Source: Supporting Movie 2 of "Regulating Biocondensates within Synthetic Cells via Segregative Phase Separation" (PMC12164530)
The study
The authors make cell-sized lipid vesicles (liposomes) on a microfluidic chip and load them with two polymers that can demix, polyethylene glycol (PEG) and dextran (DEX), plus poly-L-lysine (PLL) and ATP, which can together form condensates. Changing the outside solution triggers phase separation. No living cells are involved.

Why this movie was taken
It belongs to experiments meant to trigger only PEG/DEX demixing, using a hypertonic sucrose solution while the pH stays too low for PLL/ATP condensation. The membrane is DOPC with 0.1% rhodamine-labelled lipid (red), DEX carries Alexa Fluor 647 (shown cyan) and PLL carries FITC (shown green); overlapping colours mix in this single merged view. Wide-field fluorescence. The related data were collected about 20 min after the trigger, so the printed clock probably does not start at the trigger. It runs from 0 to 78 s, about 2 s per frame. Scale bar 10 µm.

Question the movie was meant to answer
Where are the DEX-rich domains and PLL in the liposome, and do their positions change over time?

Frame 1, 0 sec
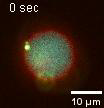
This synthetic cell is a liposome about 15 µm across, whose DOPC membrane encloses PEG, DEX, PLL and ATP. The bilayer passes water far more readily than polymers, so hypertonic sucrose outside should draw water out and concentrate the contents. Above a threshold, PEG and DEX are known to demix into two watery phases. The low pH should prevent PLL/ATP condensation, probably because ATP's phosphates carry too little negative charge to bridge PLL's positive chains. The movie asks where DEX-rich domains and PLL sit, and whether they move.

At clock 0, probably well after the trigger, the contents are already uneven. DEX signal spans most of the lumen without a sharp internal phase boundary, though wide-field blur could hide domains stacked in depth. PLL signal is stronger along one flank and in a patch at the pole nearest the scale bar, where it overlaps lipid signal, with a faint, out-of-focus haze beyond the membrane. A compact body under 2 µm wide at the membrane is intense in mixed signal, consistent with PLL and DEX together. It could be a small DEX-rich domain that has taken up PLL, but an attached vesicle or polymer–lipid aggregate is also possible; this single frame cannot tell whether it lies inside.

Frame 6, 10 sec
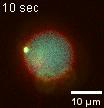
The small body stays associated with the membrane but is mobile. It jitters back and forth and ends about 1 µm along the rim toward the PLL-rich flank, with no steady direction. That suits thermal motion of something held at or near the bilayer; a free particle this size in water would typically wander farther in 10 s. A faint companion beside it at the start is no longer separate by 4 s, so the two may have fused, or one may have moved behind the other. The body looks two-toned at 8 s, but the step falls on a compression-block boundary, so it does not show its contents separating.

Inside, PLL remains enriched along the same flank and near the pole, while DEX still fills the lumen without a resolvable boundary. The polar patch looks more diffuse, and faint haze now also appears beyond the adjacent rim, probably from out-of-focus material shifting nearby. The liposome keeps its diameter, so any water loss now is too slow to detect over 10 s.

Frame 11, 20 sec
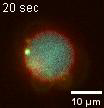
Small PLL- and lipid-bearing bodies are moving at and around the membrane, while the bulk contents stay put. The bright body slides just under 1 µm along the rim toward the PLL-rich flank, with a brief reversal at 14 s, continuing the slow motion of something held near the bilayer.

A second, dimmer body sharpens just outside the rim near the scale-bar pole by 14–16 s, then blurs by 20 s. It carries PLL and lipid signal but little evident DEX, so it is probably an attached vesicle or polymer–lipid aggregate passing through focus, rather than a newly formed DEX-rich domain. Similar haze strengthens beside the bright body.

The flank's PLL–lipid patch shifts 1–2 µm toward the rim, mostly after 16 s. Because it combines both signals, it may be material on the membrane's upper or lower surface, projected over the lumen, rather than PLL dissolved inside. DEX still shows no resolvable boundary, and the liposome's diameter is unchanged.

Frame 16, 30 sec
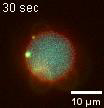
Small bodies at the membrane move independently, while the DEX-filled lumen shows no resolved domains and its diameter holds. The bright PLL/DEX body creeps another 0.9 µm or so along the rim toward the PLL-rich flank. Three intervals with net movement the same way now hint at slow drift on top of the thermal jitter I first described.

The haze beside it does the opposite: it moves about 2 µm along the rim away from the bright body, then sharpens by 30 s into a dim PLL–lipid spot. This supports a small vesicle or aggregate coming into focus. Opposite movements argue against the whole liposome simply turning in the image plane.

The flank's PLL–lipid patch shifts about 2 µm toward the scale-bar pole, mostly by 24 s, then hovers. Such mobility suits material carried on the fluid membrane, though focus could contribute. The bright body looks PLL-richer on its lumen-facing edge from 24 s, but only colour steps there, at a compression-block boundary, and brightness shows no second peak, so this is not evidence for a second body.

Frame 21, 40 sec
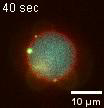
The bright PLL/DEX body wanders along the membrane without a consistent direction. It reverses its earlier course, moving about 1 µm along the rim away from the PLL-rich flank, mostly in the last 2 s. This weakens the slow drift I suggested at 30 s and favours confined thermal motion. The polymer-filled lumen, more viscous than water, could also slow a body inside it, so its speed alone does not prove attachment; its persistence at the rim is better evidence.

The liposome shifts roughly half a micrometre sideways near the end, accounting for much of the dim PLL–lipid spot's net movement. Another such spot sharpens at the scale-bar pole at 40 s. It is probably not the body seen near there at 14–16 s: that one seems to have spread into a faint PLL disc farther along the rim, which persists beside the new spot. The disc is best explained as the same body out of focus.

The flank's PLL–lipid patch retreats about 1 µm from the rim after 36 s, still mobile but not dispersing. DEX shows no resolved domain, and the diameter holds.

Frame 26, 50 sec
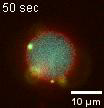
The bright PLL/DEX body's path now looks like back-and-forth wandering along the membrane. It slides another 1.5 µm or so away from the PLL-rich flank, fastest between 46 and 48 s, and ends about 0.7 µm past its starting place on the rim. Staying at the rim throughout suggests it is held at or near the bilayer, without showing which side.

The flank's PLL–lipid patch shifts 1–2 µm toward the rim, and from 46 s a lipid-richer area appears beside its PLL-rich part. Two membrane-associated bodies may be separating in projection, though colour compression could exaggerate the split. The faint PLL disc beyond this stretch of rim brightens too, as if the patch were the same body nearing focus.

Around the rim, bodies keep changing focus independently. The dim spot beyond the bright body moves farther round and blurs away, the polar spot sharpens, and the disc beside it gathers into a PLL–lipid haze from 46 s, probably the body of 14–16 s returning toward focus. These look like attached vesicles or aggregates at different depths, not new condensates. DEX still fills the lumen without a resolved domain, and the diameter holds, so nothing here shows ongoing demixing or water loss.

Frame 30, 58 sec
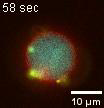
The PLL-rich part of the flank patch gathers into a compact body at the rim, probably as it slides along the curved membrane from above or below into the focal plane. It moves just over 1 µm outward, mostly by 52 s; its bright area halves to about 5 µm² by 56 s as its peak doubles, then it elongates slightly. PLL signal over the central lumen falls by about a tenth, while PLL summed over the liposome and its surroundings stays level and DEX barely changes. PLL is therefore relocating or refocusing in view rather than bleaching. Focus explains the brightening more easily than new condensation, though PLL gathering locally cannot be excluded. A lipid-richer area stays behind over the lumen, favouring two separate bodies.

The bright PLL/DEX body slides about half a micrometre back toward that flank relative to the membrane. It dims in all three signals from 54 s as it appears farther inward, as expected for a body moving over a sphere out of focus. The polar spot travels about 2 µm along the rim toward the neighbouring PLL–lipid haze without clearly merging, while the flank body hardly changes its place along the rim. Such unequal motion makes liposome rotation a poor explanation. DEX still fills the lumen with no resolved domain, and the diameter holds.

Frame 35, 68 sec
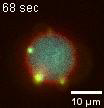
The flank's PLL–lipid body keeps gliding along the membrane, now toward the scale-bar pole. It covers about 2 µm, just over half of it by 62 s, and its elongated form becomes round and compact. A liquid-like body could round up under interfacial tension, or two overlapping bodies could have merged or lined up, but refocusing could look the same. The lipid-richer area over the lumen draws in toward this body and the rim, so both are probably membrane-held material entering focus together.

Besides strong PLL and lipid, the body shows a weak DEX signal, much lower relative to PLL than in the bright body, and colour compression may supply some of it. A PLL-bearing vesicle or polymer–lipid aggregate fits best, but a small DEX-rich domain holding PLL cannot be excluded.

The polar spot jumps over 1 µm the same way by 60 s, then lingers and dims at 68 s as its neighbouring haze fades, so fusion is unproven. The bright PLL/DEX body regains intensity at 60 s, fluctuates, and stays within about half a micrometre. Its near-stillness while the other two move again argues against rotation. Inside, DEX shows no resolved domain, and the diameter holds.

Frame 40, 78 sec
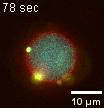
Membrane-associated bodies keep moving separately in this last interval, with no sign of bulk demixing. The polar spot glides about 2 µm along the rim toward the flank's PLL–lipid body by 72 s, then returns about 1 µm. It leaves the PLL–lipid haze behind and looks paler and less PLL-rich, so the two are probably distinct bodies that overlapped, not fusing ones. A faint spot at the opposite pole slides roughly 2 µm and fades by 76 s, while the flank body stays within half a micrometre. Such unequal motion again rules against rotation as the main cause.

The bright PLL/DEX body edges outward by about half a micrometre and brightens from 74 s in PLL, DEX and lipid signals together, back to about its level at 0 s. Its brightness has been highest whenever it lies farthest out, so this is probably a return over the curved membrane to the focal plane. It does not reveal a change in composition, nor whether the body sits inside or outside.

DEX still fills the lumen without a resolved domain, and the diameter holds. PLL signal over the lumen slips by another tenth and is modestly richer on the side opposite the bright body, mainly because the flank side has lost signal. Over 78 s, the peripheral bodies change position and PLL's pattern shifts with them, while DEX stays in place.

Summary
This synthetic cell is a DOPC liposome about 15 µm across, holding PEG, DEX, PLL and ATP. Hypertonic sucrose should draw out water and push PEG and DEX past their demixing threshold, while the low pH should prevent PLL/ATP condensation. No demixing event is visible here. From 0 to 78 s the DEX signal fills the lumen without a resolved boundary and the diameter holds, so any volume change was probably mostly over before filming.

The activity is at the membrane. A body under 2 µm wide, mixing PLL, DEX and lipid signal, wanders along the rim: toward the PLL-rich flank until 30 s, back past its start by 50 s, then reversing again. It dims at 54–58 s, when it appears farther inward, and ends bright, as expected for a body moving over a sphere through the focal plane. The flank's diffuse PLL–lipid patch gathers into a compact rim body by 56 s, which glides toward the scale-bar pole by 68 s. Smaller PLL–lipid spots move in and out of focus. Unequal motions argue against whole-liposome rotation as the main cause.

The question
Partly answered. PLL collects at the rim and its pattern changes. PLL signal over the central lumen falls by about a third, mostly after 40 s, and rises by about a fifth toward the rim, while the total stays level. On the flank side of the lumen it halves; on the opposite side it rises only slightly. Much of this is probably membrane-held material coming into focus, rather than dissolved PLL crossing the lumen. The authors' caption to a companion movie does describe PLL migration induced by demixing, but this merge cannot separate that from refocusing.

The DEX-rich domains are not clearly located. A domain about 4 µm wide, with contrast like those in the companion movies, should probably have been detectable; one of 2 µm would be hidden by wide-field blur. The bright rim body (0, 40 and 78 s) is the strongest DEX-bearing candidate, and the flank body (56–78 s) a weaker one, but vesicles or polymer–lipid aggregates fit too. In a companion movie with a combined trigger, small PLL bodies and a lipid-rich pocket already sit at the rim while DEX is uniform; DEX domains and a lobed membrane appear around 2.5 min. Rim bodies alone therefore do not prove demixing. Separate channels and confocal sections are needed.

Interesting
1. Bodies differ in composition: relative to PLL, the flank body carries about half the bright body's DEX signal or less. The bright body's DEX signal rivals that through the whole lumen despite its small size, suggesting several-fold enrichment, more than the roughly 1.5–2.5-fold of companion domains. A dense polymer–lipid aggregate may fit better than a simple DEX-rich domain. Confidence is moderate that they differ, low on identity. Unmerged confocal channels and PLL-free controls would test this.

2. PLL coincides with lipid although DOPC is net neutral; in simulations and supporting measurements, short polylysine does not adsorb to a neutral PC bilayer (PMC9494944). PLL might bind the labelled lipid, if that carries negative charge, or lipid-rich leftovers of liposome making, such as the octanol pocket known from one on-chip method (PMC4735860). Membrane buds from osmotic shrinkage are another option. Confidence is low, since overlap in projection could mimic binding. A neutral lipid dye, varied salt and filming from the trigger would help.

3. The bright body's mean squared travel along the rim grows to about 0.9 µm² in 10 s, or roughly 0.05 µm²/s, several times slower than expected for a free particle this size in water. The polar spot is faster, covering about 3 µm between 50 and 60 s. The bright body may be tethered, or slowed by viscous polymer inside. Confidence is moderate that it is hindered, low on the cause. Fast 3D tracking, with an external quencher to tell inside from outside, would separate these.

